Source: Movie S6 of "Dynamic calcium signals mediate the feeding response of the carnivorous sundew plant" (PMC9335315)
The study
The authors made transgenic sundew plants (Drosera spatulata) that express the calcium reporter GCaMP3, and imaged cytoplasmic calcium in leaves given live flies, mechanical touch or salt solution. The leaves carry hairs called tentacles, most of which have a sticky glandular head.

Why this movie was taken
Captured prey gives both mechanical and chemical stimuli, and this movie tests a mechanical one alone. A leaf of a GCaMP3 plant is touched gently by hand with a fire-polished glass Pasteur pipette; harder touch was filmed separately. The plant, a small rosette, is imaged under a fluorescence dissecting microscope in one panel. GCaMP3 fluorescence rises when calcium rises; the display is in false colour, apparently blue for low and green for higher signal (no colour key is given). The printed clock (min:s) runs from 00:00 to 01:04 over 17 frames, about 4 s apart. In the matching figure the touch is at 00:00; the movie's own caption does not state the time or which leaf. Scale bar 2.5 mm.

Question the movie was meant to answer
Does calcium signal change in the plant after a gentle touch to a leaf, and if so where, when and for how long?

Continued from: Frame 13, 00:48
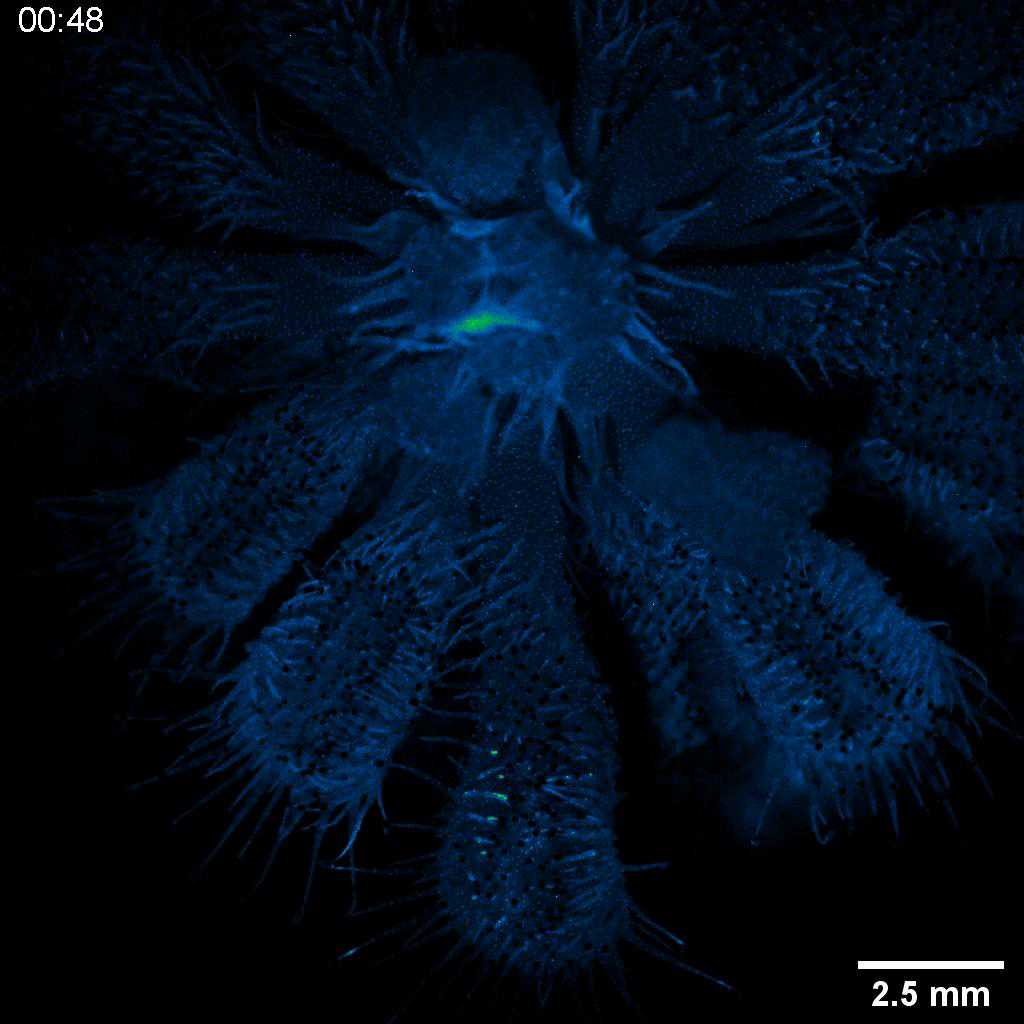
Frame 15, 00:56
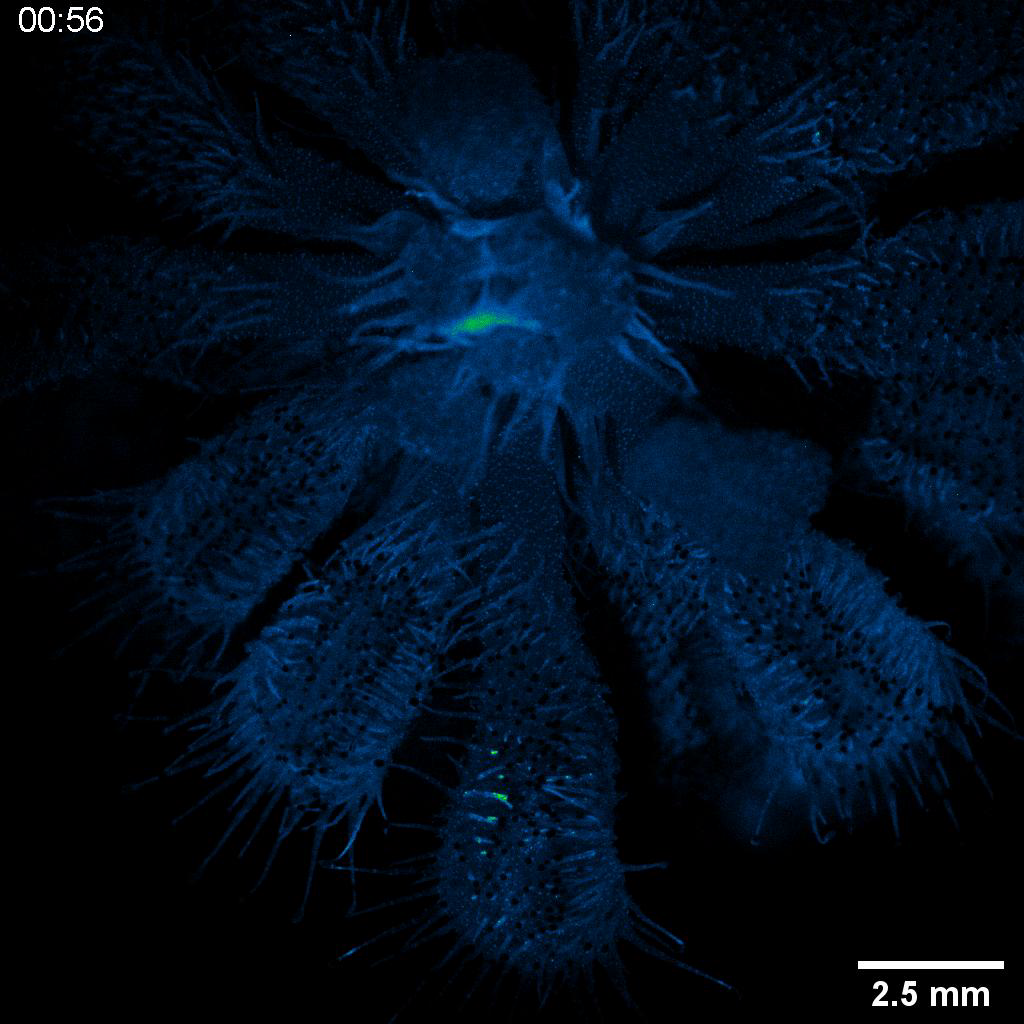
A few stalks in the touched leaf are now clearly regaining calcium rather than recovering. At the midline-facing end of one stalk, the stretch of raised GCaMP3 grows longer and brighter through 00:52 and 00:56, and is about half again as bright as at its low near 00:40. A neighbouring stalk on this flank climbs in parallel. Other spots on the flank, and the residual signal toward the blade tip, hold roughly steady, while the persistent stalk on the opposite flank keeps falling.

In the climbing cells, continued entry or release from internal stores probably now exceeds removal, perhaps under lingering strain or because a new round of electrical activity has begun; in other work, one touch sets off a series of action potentials in a tentacle (PMC10181276). Minor local damage is another possibility. A strong reporter could amplify the signal, but fixed expression would not make it grow, and the leaf holds its position and focus, so movement is an unlikely cause.

The renewed rise stays within these stalks: the surrounding blade keeps only its earlier residue, the petiole and neighbouring leaves show no new rise, and no tentacle visibly bends toward the leaf centre.

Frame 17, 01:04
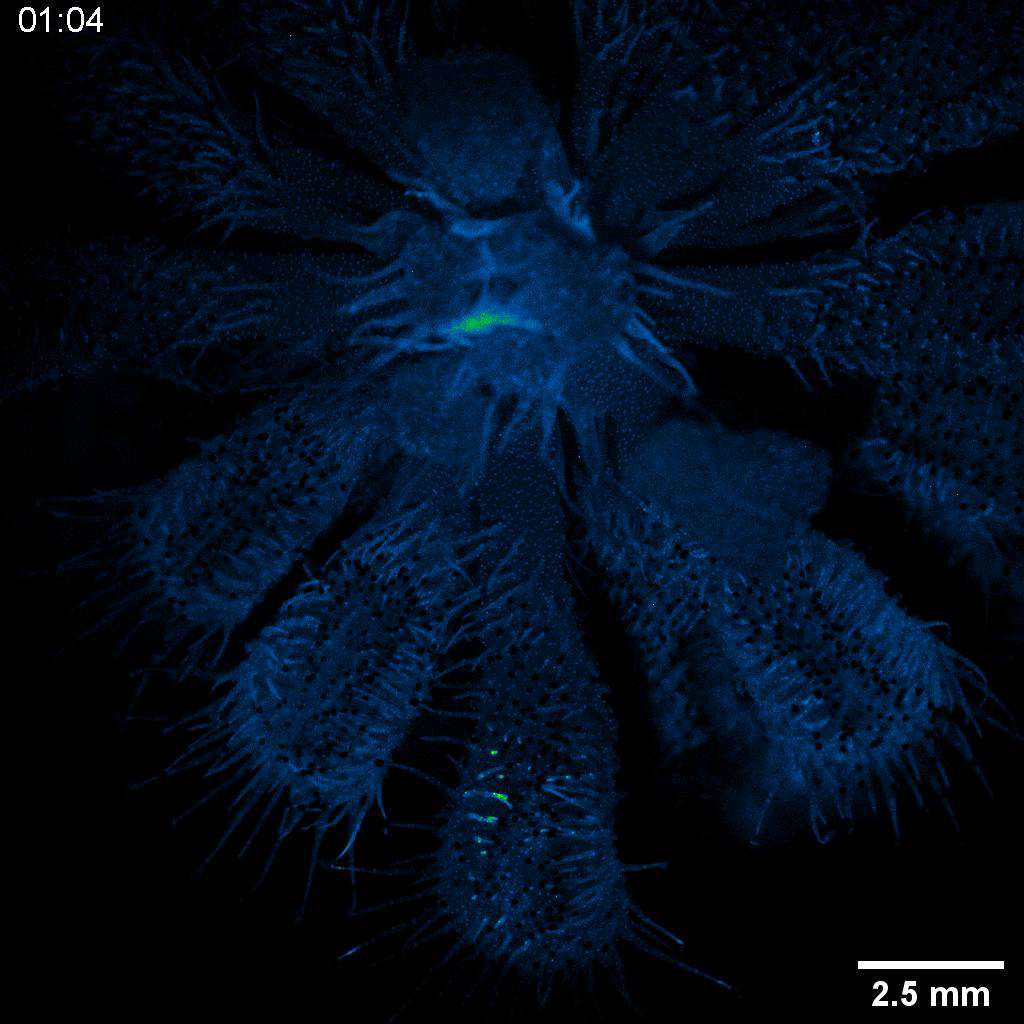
The touched leaf ends in a mixed state: most stimulated tentacles are much reduced, while a few stalks on one flank hold the calcium they regained after 00:40. The stalk that climbed to 00:56 keeps its new level through 01:00 and 01:04, about half again above its low, and its neighbour edges up further. The gain has lasted, so it is a slow second rise rather than flicker. Renewed entry or release, lingering strain or slight damage could explain it, but the movie cannot separate them. Two weaker residues remain: the blade surface among the responding tentacles is still above its level before the touch, and so is the lone marginal tentacle next door.

The petiole and neighbouring blades show no rise, and no tentacle visibly bends. Gentle touch therefore evoked a fast calcium rise in tentacle stalks, seen by 00:12 and mostly cleared over 20 to 30 s, followed by a slower rise in the adjoining blade. Force alone can trigger calcium here, but over this minute it produced no signal leaving the outer blade for the petiole, and no movement. Slower bending, or calcium changes in the dark gland heads, could have been missed.

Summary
A sundew leaf detects prey through its tentacles, and in other work touching a tentacle head triggers action potentials that run to the stalk base but not into the trap tissue (PMC10181276). This movie gives the leaf force without food. At 00:00 to 00:04 GCaMP3 is low across all blades. At 00:08 the touched blade is pushed aside, with no clear calcium rise yet. By 00:12 it has swung back, and calcium is high in the stalks of a subset of its tentacles on both flanks, probably because deflection opened mechanosensitive or voltage-gated channels. One marginal tentacle on the adjacent leaf also responds, probably because the moving blade tugged it. As the stalks begin to clear, the blade tissue between them keeps gaining calcium, to about twice its resting level by 00:20 to 00:24, then falls slowly to a residue that lasts to 01:04. Stalk signal falls at different rates on the two flanks and is mostly gone by 00:32 to 00:40. A few stalks on one flank then slowly regain calcium until about 00:56 and hold it. The petiole, crown and neighbouring blades show no spreading rise, and no tentacle visibly bends; a slight plant-wide brightening at 00:24 to 00:28 looks like stray light.

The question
Yes: calcium rises after the gentle touch, first in individual tentacle stalks of the touched leaf and one marginal tentacle next door, then more weakly in the blade among the responding tentacles. The stalk rise is absent at 00:00, first visible at 00:12 and much reduced by 00:32; the blade rise peaks 8 to 12 s after the stalks. Nothing travels to the petiole or the rest of the plant. That absence is meaningful, since in the companion hard-touch movie of what looks like the same plant a wave fills the leaf and reaches the crown and other leaves within about 30 s. The timing is only partly answered: contact is inferred from blade movement and sampling is every 4 s. The blade residue and the stubborn stalks outlast the recording. It shows one leaf of one plant, and dark gland heads could hide calcium changes.

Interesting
1. The blade tissue brightened as stalks dimmed, and only around the responding tentacles. A slow signal may pass from tentacle bases into the blade, as the authors' caption describes for a fly-stimulated tentacle; direct pressure of the glass on the blade could do the same. The delay is clear, its cause is not. Test: deflect single tentacles with a calibrated probe, press the blade alone, and image faster at higher magnification.

2. A few stalks regained calcium after 00:40 while the opposite flank kept recovering. This could reflect repeated electrical activity, lingering strain from stuck mucilage or slight damage. The second rise is clear in two neighbouring stalks; its cause is not. Test: record electrical potential with a ratiometric calcium sensor, remove mucilage, stain for damage, and apply channel or pump inhibitors.

3. Stalk calcium rose without visible bending within about 50 s. In another sundew, D. rotundifolia, only about one in five peripheral tentacles moved after a touch, with a median delay of 26 s (PMC9740574), so one brief touch may fall below the threshold for movement, or bending may come later. Low confidence, given the top view and short recording. Test: give one or repeated deflections while recording calcium, electrical potential and side-view tentacle angle for many minutes.

